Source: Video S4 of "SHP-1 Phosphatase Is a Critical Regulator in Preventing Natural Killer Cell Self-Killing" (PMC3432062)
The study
The authors use lentiviral shRNA to silence the phosphatase SHP-1, which acts downstream of inhibitory receptors, in primary natural killer (NK) cells from C57BL/6NCrl mouse spleen. They ask what SHP-1 does in mature NK cell activity and survival, and film cultures live to look at cell contacts and death.

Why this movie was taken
It is the mock-transduced control (no shRNA) for companion movies of cells given a control shRNA against EGFP or the SHP-1 shRNA. Only NK cells are present, with no added target cells and no green tracker dye. They sit in HBSS with 10% FCS and 50 U/ml IL-2 at 37°C in a well of a 24-well plate. Single panel: cells appear in grey; the dye 7AAD in the medium enters dying cells and would show as red. 10X objective, Zeiss Observer 710. The printed clock (h:min:s) runs from about 4 s to 4 h 59 min; 293 frames, so about 1 min per frame, although the methods say images were taken every 25 s. No scale bar.

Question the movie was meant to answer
How do mock-transduced NK cells behave over about 5 h, do they form lasting contacts with each other, and do any take up 7AAD?

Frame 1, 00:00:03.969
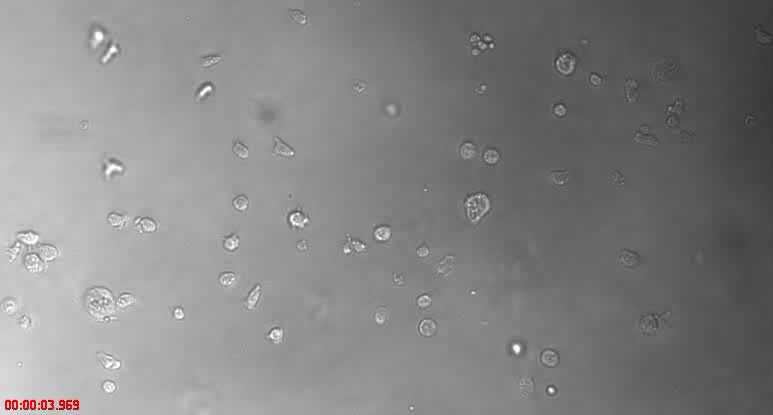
These are mouse splenic NK cells kept in IL-2, which sustains their survival, growth and granule content. In other work, activated NK cells crawl and repeatedly probe neighbours: activating receptors signal through kinases to drive adhesion and release of perforin and granzymes, while inhibitory receptors recruit phosphatases such as SHP-1, which remove phosphates from that pathway and damp it (PMC3418551). NK cells carry MHC class I themselves, so NK–NK meetings can test this brake without any added target. These mock-transduced cells should still have their SHP-1, so they set the baseline for contact duration and death.

At the start the population is sparse and mixed. Many cells are round, while others are elongated or tapered with an uneven outline, the polarized form expected of crawling lymphocytes, though one frame cannot show movement. Most cells stand alone, but a few already touch, including a small group and a large, granular cell with a smaller one against it; the large cell may be a highly activated NK cell, a swollen dying one or a contaminating macrophage. A few clusters of small spheres look like apoptotic fragments. Neither these nor any cell shows 7AAD. Without one positive cell to prove the dye is detectable here, its absence cannot be read as intact membranes.

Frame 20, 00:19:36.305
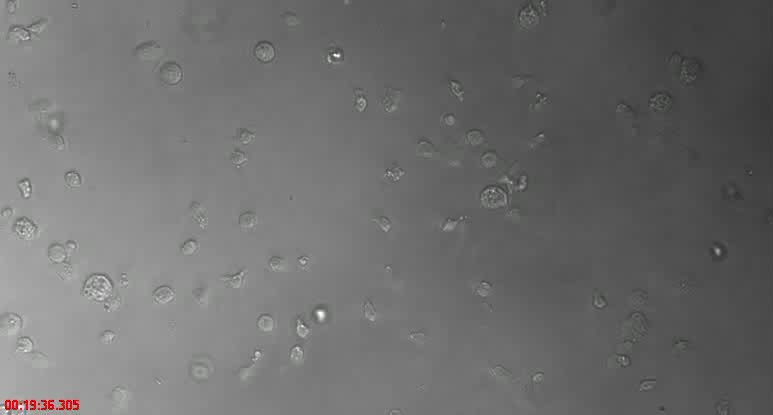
The NK cells are actively migrating and making mostly brief contacts, as expected if inhibitory signalling is intact, though this movie cannot show SHP-1 at work. Small cells change shape and position so much within a few minutes that most cannot be followed individually; crawling driven by actin probably accounts for the tapered, tailed forms, while some blurred cells may simply be drifting in the medium.

The group of touching cells near the large granular cell loosens within minutes. At about 16.5 min several cells line up as a chain reaching that large cell, but by 19.6 min the chain has broken up, so touching did not commit them to a stable synapse. The large cell itself hardly moves while small neighbours come and go, and a second large granular cell in mid-field also keeps company with changing partners. Both keep an intact outline for 20 min, which weakens the dying-cell reading and fits an adherent macrophage or a large activated NK cell. No 7AAD signal appears on any cell, which still says nothing about membranes unless the dye is detectable here.

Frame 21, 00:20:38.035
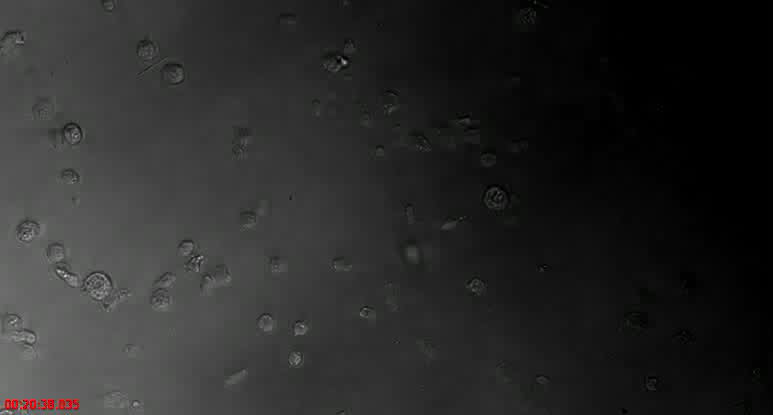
The NK cells are still making and breaking contacts within about a minute, and the large granular cell near the left edge has regained partners. An elongated cell now bridges it to a smooth round neighbour, and small irregular cells press against its opposite side. Nearby, an elongated cell meets a round one that stood alone a minute ago. These probably reflect adhesion-driven probing, but one frame cannot tell a synapse from a passing touch.

The large granular cell in mid-field has lost most of the small cells beside it, so contacts are dissolving as others form. Both large cells hold their positions, consistent with firm attachment. A round cell in the upper field has vanished from its place, a shift probably too fast for crawling alone, so some loosely attached cells may be drifting.

No 7AAD uptake is visible. Dimmer illumination hides cells on the right, so their apparent loss is not evidence of death.

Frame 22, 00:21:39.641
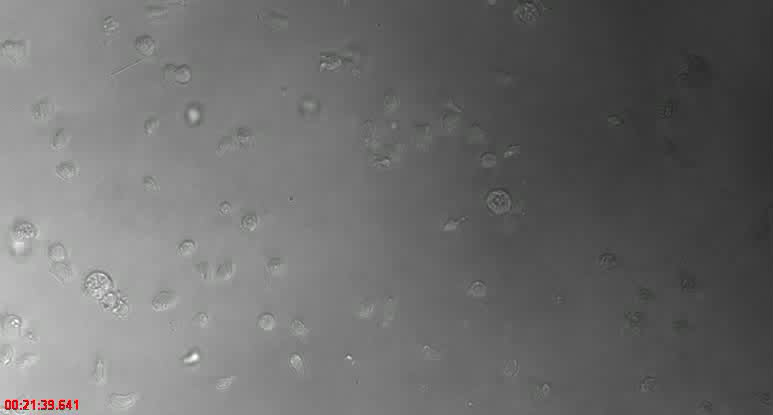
The NK cells keep trading partners, and the bridge at the left-hand large granular cell has already come apart. The elongated cell has let go of the large cell and become tapered, but still lies against its smooth round neighbour. That contact with the large cell lasted about a minute or two, which fits probing without commitment. On the opposite side, small cells remain against the large cell and now look rounder and more granular. This contact has persisted for at least a minute, so it is worth following, though rounding alone does not show killing.

The mid-field large cell stays put, and some round cells barely move while irregular neighbours shift or leave, so motility varies widely among cells. Several bright, blurred bodies have appeared where none lay a minute ago; they are probably cells floating above the focal plane, which strengthens the drift explanation.

Cells on the right are visible again with brighter illumination, so they had not been lost. No 7AAD uptake is visible.

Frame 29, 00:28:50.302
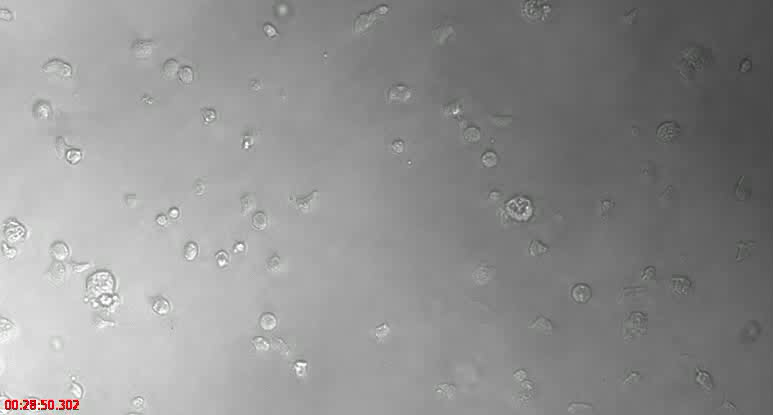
The small cells held against the left-hand large granular cell now look as if at least one is dying. Over about seven minutes the attached material goes from rounded, granular cells to a compact, bright body ringed by small beads, pressed against or overlapping the large cell's edge. Shrinkage and blebbing would fit apoptosis, in which caspases dismantle the cytoskeleton while the membrane still excludes dye, so the absence of visible 7AAD does not rule it out. The large cell could be a macrophage taking up a dying neighbour, or an NK cell that killed it; grey contrast cannot separate these.

Not every contact is brief: the smooth round cell still has a tapered partner beside it, though the partner keeps changing shape. Meanwhile another small cell met the large one and left within minutes, so probing continues alongside longer adhesion.

The mid-field large cell is not fixed, as I suggested earlier: it has moved nearly one diameter while a nearby round cell stayed put, which suggests slow crawling.

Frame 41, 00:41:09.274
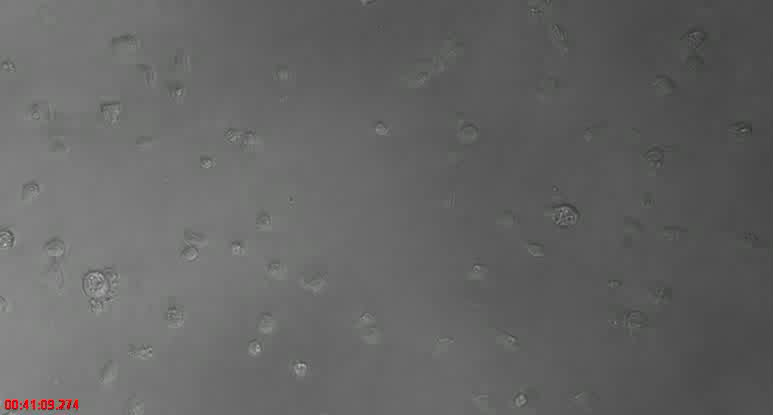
The NK culture now shows slow, persistent migration and some longer adhesion alongside the brief probing. The mid-field large granular cell has advanced steadily in one direction by about one and a half diameters in 12 min, while a round cell nearby barely moved. That favours crawling, probably actin-driven, over drift, without settling whether it is a macrophage or an activated NK cell.

The left-hand large cell stays put and intact. The compact bright body at its edge is no longer distinct within about four minutes, and small irregular bodies now cling to its side and lower margin. Breakup of an apoptotic neighbour or partial uptake could explain this, but so could exchange of attached cells, so death remains unproven.

In the upper right, a granular cell and a smaller partner stay pressed together for at least six minutes. Stable contact therefore occurs without obvious lysis, though adhesion alone does not identify a synapse. No 7AAD uptake is visible; reduced contrast makes subtle blebbing harder to judge.

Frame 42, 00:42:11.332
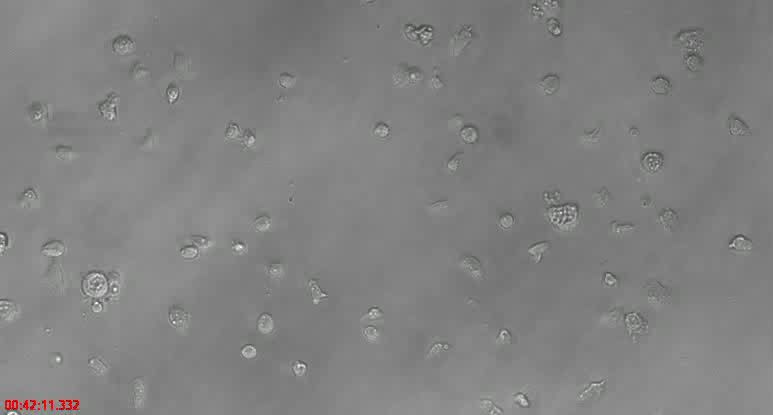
The mid-field large granular cell is reshaping rather than advancing: within a minute it goes from nearly round to broad, with a blunt upper edge, granules packed toward that side and a paler lower margin, while its centre hardly moves. This probably reflects actin remodelling during a pause or turn. A granular small cell or cluster now sits against its upper side, where only a speck was visible before, so a new contact is possible. One frame cannot show whether it is a live partner or apoptotic fragments.

The smooth round cell near the left-hand large cell, which had stayed round for twenty minutes, lengthens into an oval within this minute. Crawling could do this, but so could a rounded cell beginning to divide, so it is worth following.

Some adhesions persist. The upper-right pair stays together for at least seven minutes, and the left-hand large cell still holds a pale neighbour and a small round body beneath it. That body could be an apoptotic fragment, but the large cell's outline remains intact and nothing shows uptake. No 7AAD uptake is visible.

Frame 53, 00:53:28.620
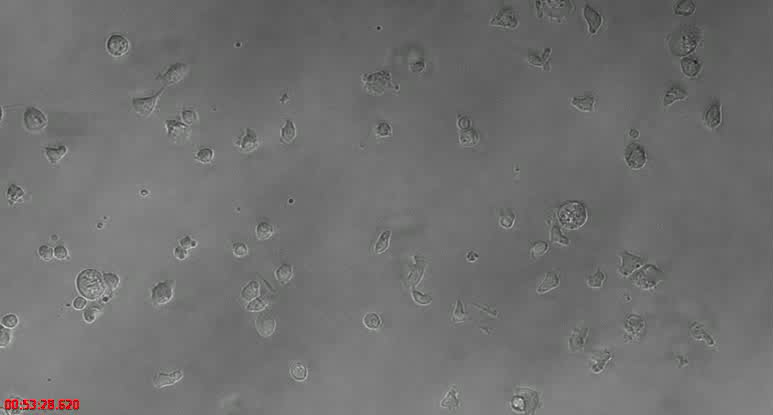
One cell in the culture has divided. The smooth round cell near the left-hand large granular cell lengthens, pinches in the middle with a ruffled surface over about three minutes, and by about six minutes in is two equal small cells side by side. This is cytokinesis, with an actomyosin ring probably closing the furrow, and it shows that at least one cell here is healthy enough to proliferate. The daughters still touch at the end, so a close pair is not always an encounter.

Other cells are probing neighbours in series. One elongated cell left an oval partner, met a small granular cell within about two minutes, then extended toward and touched a second round cell about seven minutes in. The cells it appears to have visited remain intact, so contact was not visibly lethal over this short time.

The upper-right pair has now held for at least 18 min without obvious lysis. The left-hand large cell has gained smooth round bodies along its lower edge, which could be live cells or apoptotic fragments. The mid-field large cell rounded up with little displacement, supporting a pause in crawling. Elsewhere, a thin strand joins two cells, probably a stretched tail or membrane tether. No 7AAD uptake is visible.

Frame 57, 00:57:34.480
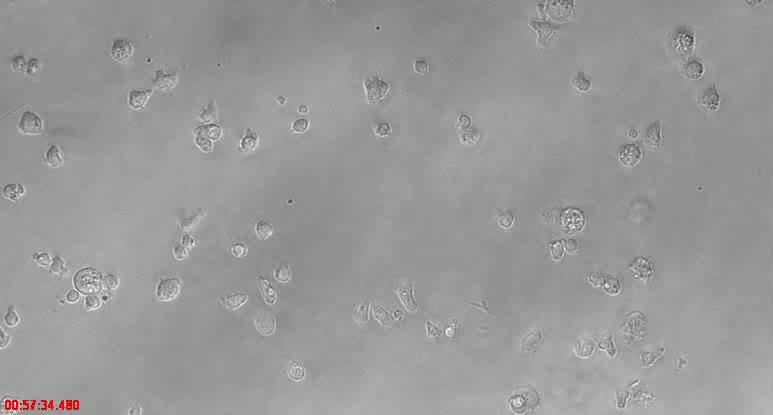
The NK cells are ending some contacts and tightening others, and rupture or retraction of the strand I described earlier fits a stretched tail or membrane tether. It held for at least a minute, then was gone within the next; both cells pulled in their tapered ends and separated intact. By the end each extends a point toward the other, so parting did not stop them probing again, probably through new actin protrusions.

Nearby, a lone cell changed shape, reached a granular neighbour within about two minutes and stayed, building a compact cluster of at least three cells. Its members remain intact, so this is adhesion without visible killing. Below the left-hand large granular cell's level of crowding, a central trio instead loosened, regrouped and dispersed.

The upper-right pair still touches after about 22 min, although its larger member briefly spread, then compacted. The mid-field large cell remains paused while small partners change. No 7AAD uptake is visible.

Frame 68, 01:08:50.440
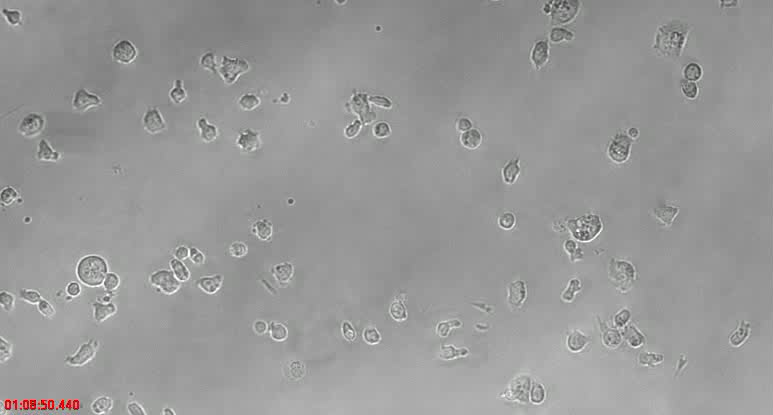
The NK cells are letting go even of their longer contacts, so prolonged adhesion here is reversible and not visibly lethal. The upper-right pair finally came apart after roughly half an hour: its granular member spread broadly and withdrew, probably by actin-driven flattening, while the small round partner stayed put and took up with another round cell. The three-cell cluster I called tightening briefly gained members, then scattered within a few minutes as intact, tapered cells.

At the mid-field large granular cell, one attached cell elongated, left, passed close to the stationary round cell and crawled away over about nine minutes, while another probably stayed attached below. The large cell has broadened again without much travel, so it remodels while largely paused.

The left-hand large cell has lost most of its company, though one round neighbour remains. It looks smoother, but focus may contribute, and its outline is intact. New groups are forming elsewhere. No 7AAD uptake is visible.

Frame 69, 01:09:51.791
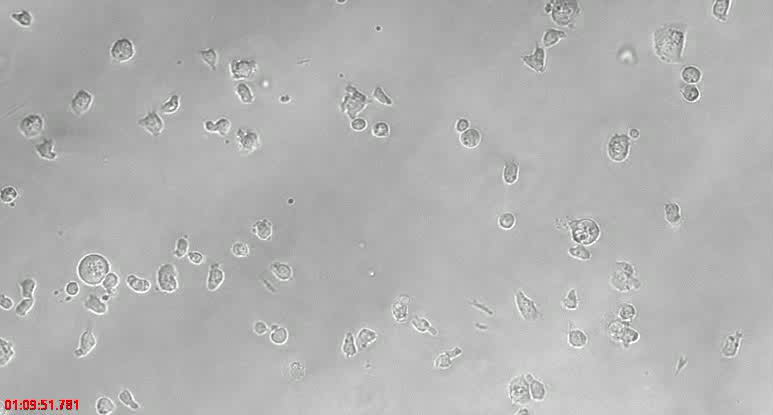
The NK cells are breaking up contacts faster than they build them around the left-hand large granular cell. A group beside it, where an elongated cell lay between a broad irregular cell and two small ones, has come apart within a minute. The broad cell has drawn in to a compact oval, the two small cells still lie close together, and a bean-shaped cell, probably the elongated one, now sits free nearer the large cell. Such quick release and reshaping fits actin-driven crawling and adhesion turnover, and no member visibly blebs or lyses.

The two cells further left, the daughters of the earlier division, swing from a slanted to a more upright pair while staying joined end to end. About 20 min after they cleaved they are crawling but have not parted, so theirs is probably incomplete separation rather than NK recognition.

The round neighbour still holds to the large cell, whose smooth circular outline is intact. The mid-field large cell has rounded up again in place, with a small cell still beneath it, so it is cycling through shapes rather than advancing. No 7AAD uptake is visible.

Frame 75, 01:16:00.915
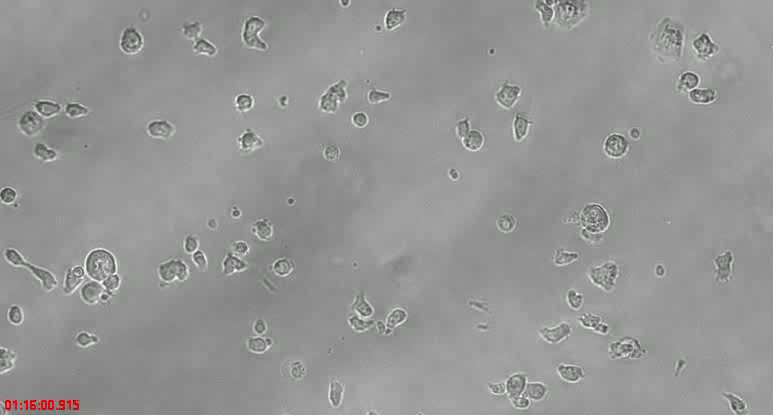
The NK cells are crowding back onto the left-hand large granular cell, so its loss of company was temporary. Within about three minutes small cells gather along its lower edge, and by the end a round cell, an elongated one and smaller bodies all press against it. Its outline stays smooth, which fits renewed adhesion rather than its lysis.

The daughter pair further left pulls apart as both cells lengthen, leaving two rounded ends connected by a thin neck. This is most likely their intercellular bridge, the midbody link that in other cells persists until ESCRT proteins cut it (PMC4284674), stretched here by daughters crawling in opposite directions nearly half an hour after cleavage.

In the lower right, a tapered cell crawls to a round one, touches it for a minute or two and leaves, with both intact. By contrast, the mid-field large cell keeps its lower partner, which shifts around its margin and flattens there, while the large cell creeps slightly upward. The bottom pair also stays together and gains members. No 7AAD uptake is visible.

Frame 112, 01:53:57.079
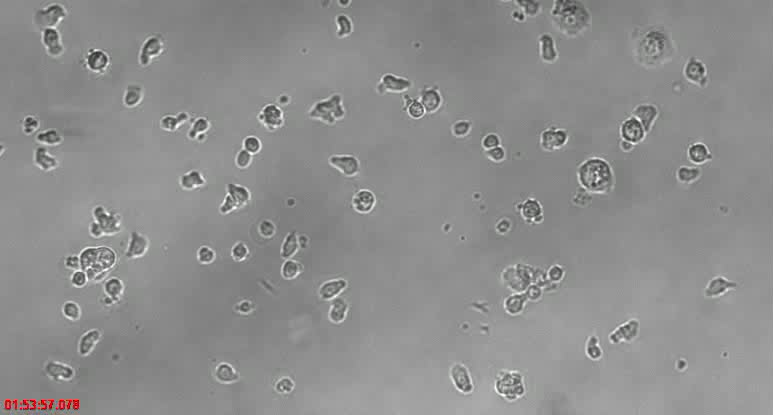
The left-hand large granular cell begins violent blebbing, and its smooth outline is lost. About eight minutes in, a clear round dome bulges from its upper side; a minute later the dome is almost as wide as the granular body, which has shrunk by nearly a fifth in diameter. In other cells, blebs inflate as cytoplasm flows in without a change in total volume (PMC6391022), and the sizes here fit that. For about 25 min lobes swell and vanish on changing sides within a minute. Small cells pile against it, so some lobes may be overlapping neighbours. By the end it is a broad, two-lobed body with a sharp edge. A dying cell could bleb like this, but so could a stressed or failed dividing one.

Further left, the neck between the two daughter cells is gone within two minutes and both appear to crawl free, as abscission would leave them about half an hour after cleavage.

In the lower right, a pale granular cell has kept small partners for at least 12 min. The bottom group is now a compact, lumpy mass, either tightly adhered cells or a blebbing one. The mid-field large cell has crept over a diameter upward, spreading angularly then rounding, and the upper-right granular cell stays flattened, suggesting firm, macrophage-like attachment. No 7AAD uptake is visible.

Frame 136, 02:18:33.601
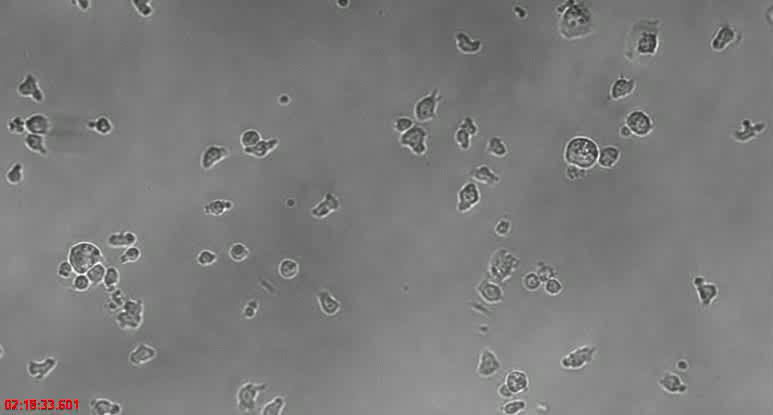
The left-hand large granular cell recovers from its blebbing. Within about 10 min the two-lobed body rounds up again into one large cell with a sharp outline, and it keeps that form to the end, so the blebbing was reversible and probably reflected surges of actomyosin tension rather than terminal apoptosis. A ragged granular cell pressed over its side early on and pulled away within about 10 min. Several small round cells then stay along its lower edge, so this looks like sustained adhesion without visible lysis. Just beyond them, a beaded cell joins granular neighbours in a lumpy mass, either a cluster or apoptotic blebbing.

The bottom lumpy mass has smoothed within minutes into a round granular cell that keeps changing partners, which argues against terminal blebbing there. In the lower right, small round partners separate intact from the pale granular cell late in the interval.

The mid-field large cell creeps most of a diameter and carries along the faint beaded body at its lower margin. Such beads have stayed at its edge for more than an hour and look more like apoptotic fragments stuck to it than a live partner. The flattened upper-right cell keeps changing how far its pale skirt spreads. No 7AAD uptake is visible.

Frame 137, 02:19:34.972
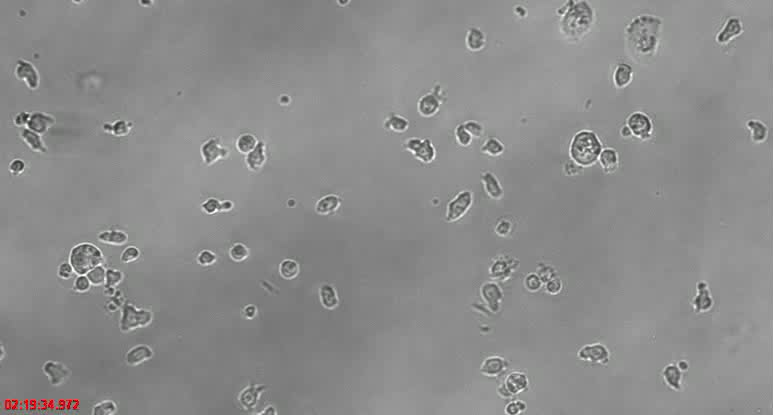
The NK cells are again dissolving a cluster within about a minute, while a few adhesions hold. In the upper-middle trio, the small cell and its lobed partner separate intact; the tapered neighbour rounds up but keeps a ragged projection, probably a retracting tail. The adjacent pair reshapes into two bean-like cells that still touch, so a cell can remodel without letting go.

The flattened upper-right cell now looks broad and evenly granular, without its dense centre. It may have respread as actomyosin tension relaxed, but a smaller cell lying over it could also have left.

In the lumpy mass beside the left-hand large granular cell, the larger body has become angular, which favours a living, crawling cell over terminal blebbing. Its beaded neighbour remains ambiguous. The large cell keeps its small round partners, and the mid-field large cell changes shape but still holds a round cell on one side and the faint beaded body below. No 7AAD uptake is visible.

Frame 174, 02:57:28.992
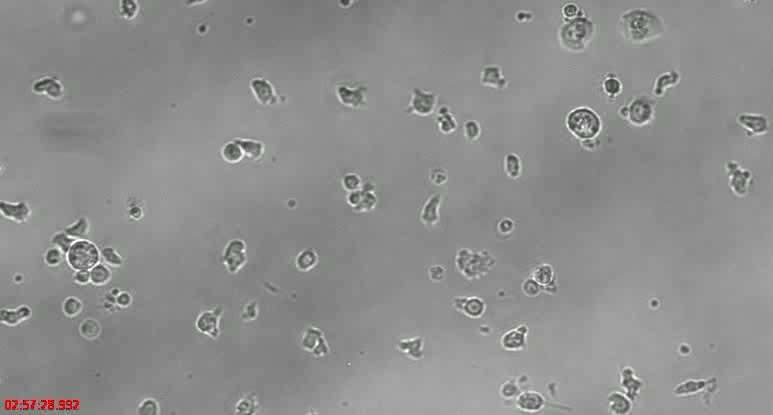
Probing continues, but one small cell now goes through what looks like apoptosis. About a minute in, a crawling cell touches the lower margin of the flattened upper-right cell; by about four minutes it has rounded up and sprouted a ring of small spheres. Over the next quarter of an hour it shrinks into a compact dark ball near the mid-field large cell and then barely moves to the end. Blebbing, condensation and loss of motility in that order fit caspase-driven death. Contact came just before it, but the movie cannot show that the neighbour killed it. Early apoptotic leukocytes exclude 7AAD (PMC3853096), so the lack of dye does not contradict this.

The pale granular cell, now below mid-field, keeps spreading and drawing in with a beaded edge, as it did earlier, so ruffling in a firmly attached, possibly macrophage-like cell is more likely than death.

Beside the left-hand large granular cell, the angular body left while the beads stayed, supporting a crawling cell next to apoptotic fragments. The large cell was again obscured by a crowd but emerges intact, with round bodies still along its lower edge. The mid-field large cell creeps less than a diameter and loses its right-hand partner.

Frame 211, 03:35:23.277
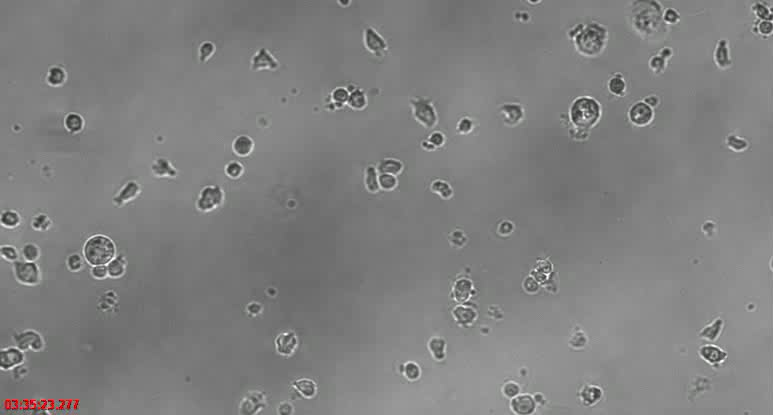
The NK cells keep making and breaking contacts around one cell that has died in place. The small dark ball near the mid-field large cell stays compact and motionless for the whole interval, still with tiny satellites, which strengthens the reading of apoptotic condensation. The beaded remains beyond the left-hand large cell also keep their place while living cells come and go around them.

The pale, beaded cell below mid-field draws in over the interval, becomes a more compact granular cell, and by the end sits against the round cell beneath it. Its beads were therefore most likely reversible ruffling or blebbing driven by actomyosin.

The left-hand large cell loses most of its crowd and moves about half a diameter with small round bodies still along its lower edge, suggesting firm adhesion without lysis. The smooth round cell nearer the left sheds its partner within six minutes, later meets a lobed one, and survives intact.

The mid-field large cell becomes angular, then rounds up, keeping its faint beaded body below. Near the lower right, faint granular remnants persist, probably cell debris. No 7AAD uptake is visible.

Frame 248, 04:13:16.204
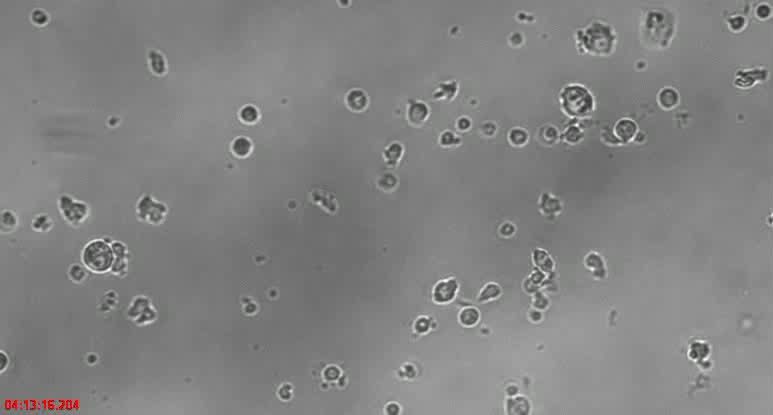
Movement in the NK culture is slowing: over five minutes cell outlines change about a quarter less than they did in the first three hours, and more cells sit round and still. Spent IL-2 or nutrients in HBSS could explain this, but nothing here tests it.

The small dark apoptotic ball does not revive. Crawling cells reach it about two minutes in and press on it; it then probably lies against the upper edge of the mid-field large cell and by about six minutes can no longer be distinguished. Uptake by that cell is possible, but so is being hidden or carried off. The lobed forms left there are probably the newcomers.

The mid-field large cell creeps upward. Its faint beads become indistinct, and a denser beaded cell arriving from the left takes their place beneath it, linked by a narrow granular strand.

The cell below mid-field spreads into a broad, pale shape against its round neighbour for much of the interval, then compacts into a granular oval and separates, with both intact, so its spreading is reversible. At the left-hand large cell, attached bodies shift from the lower edge to the side and end as a lobed mass. No 7AAD uptake is visible.

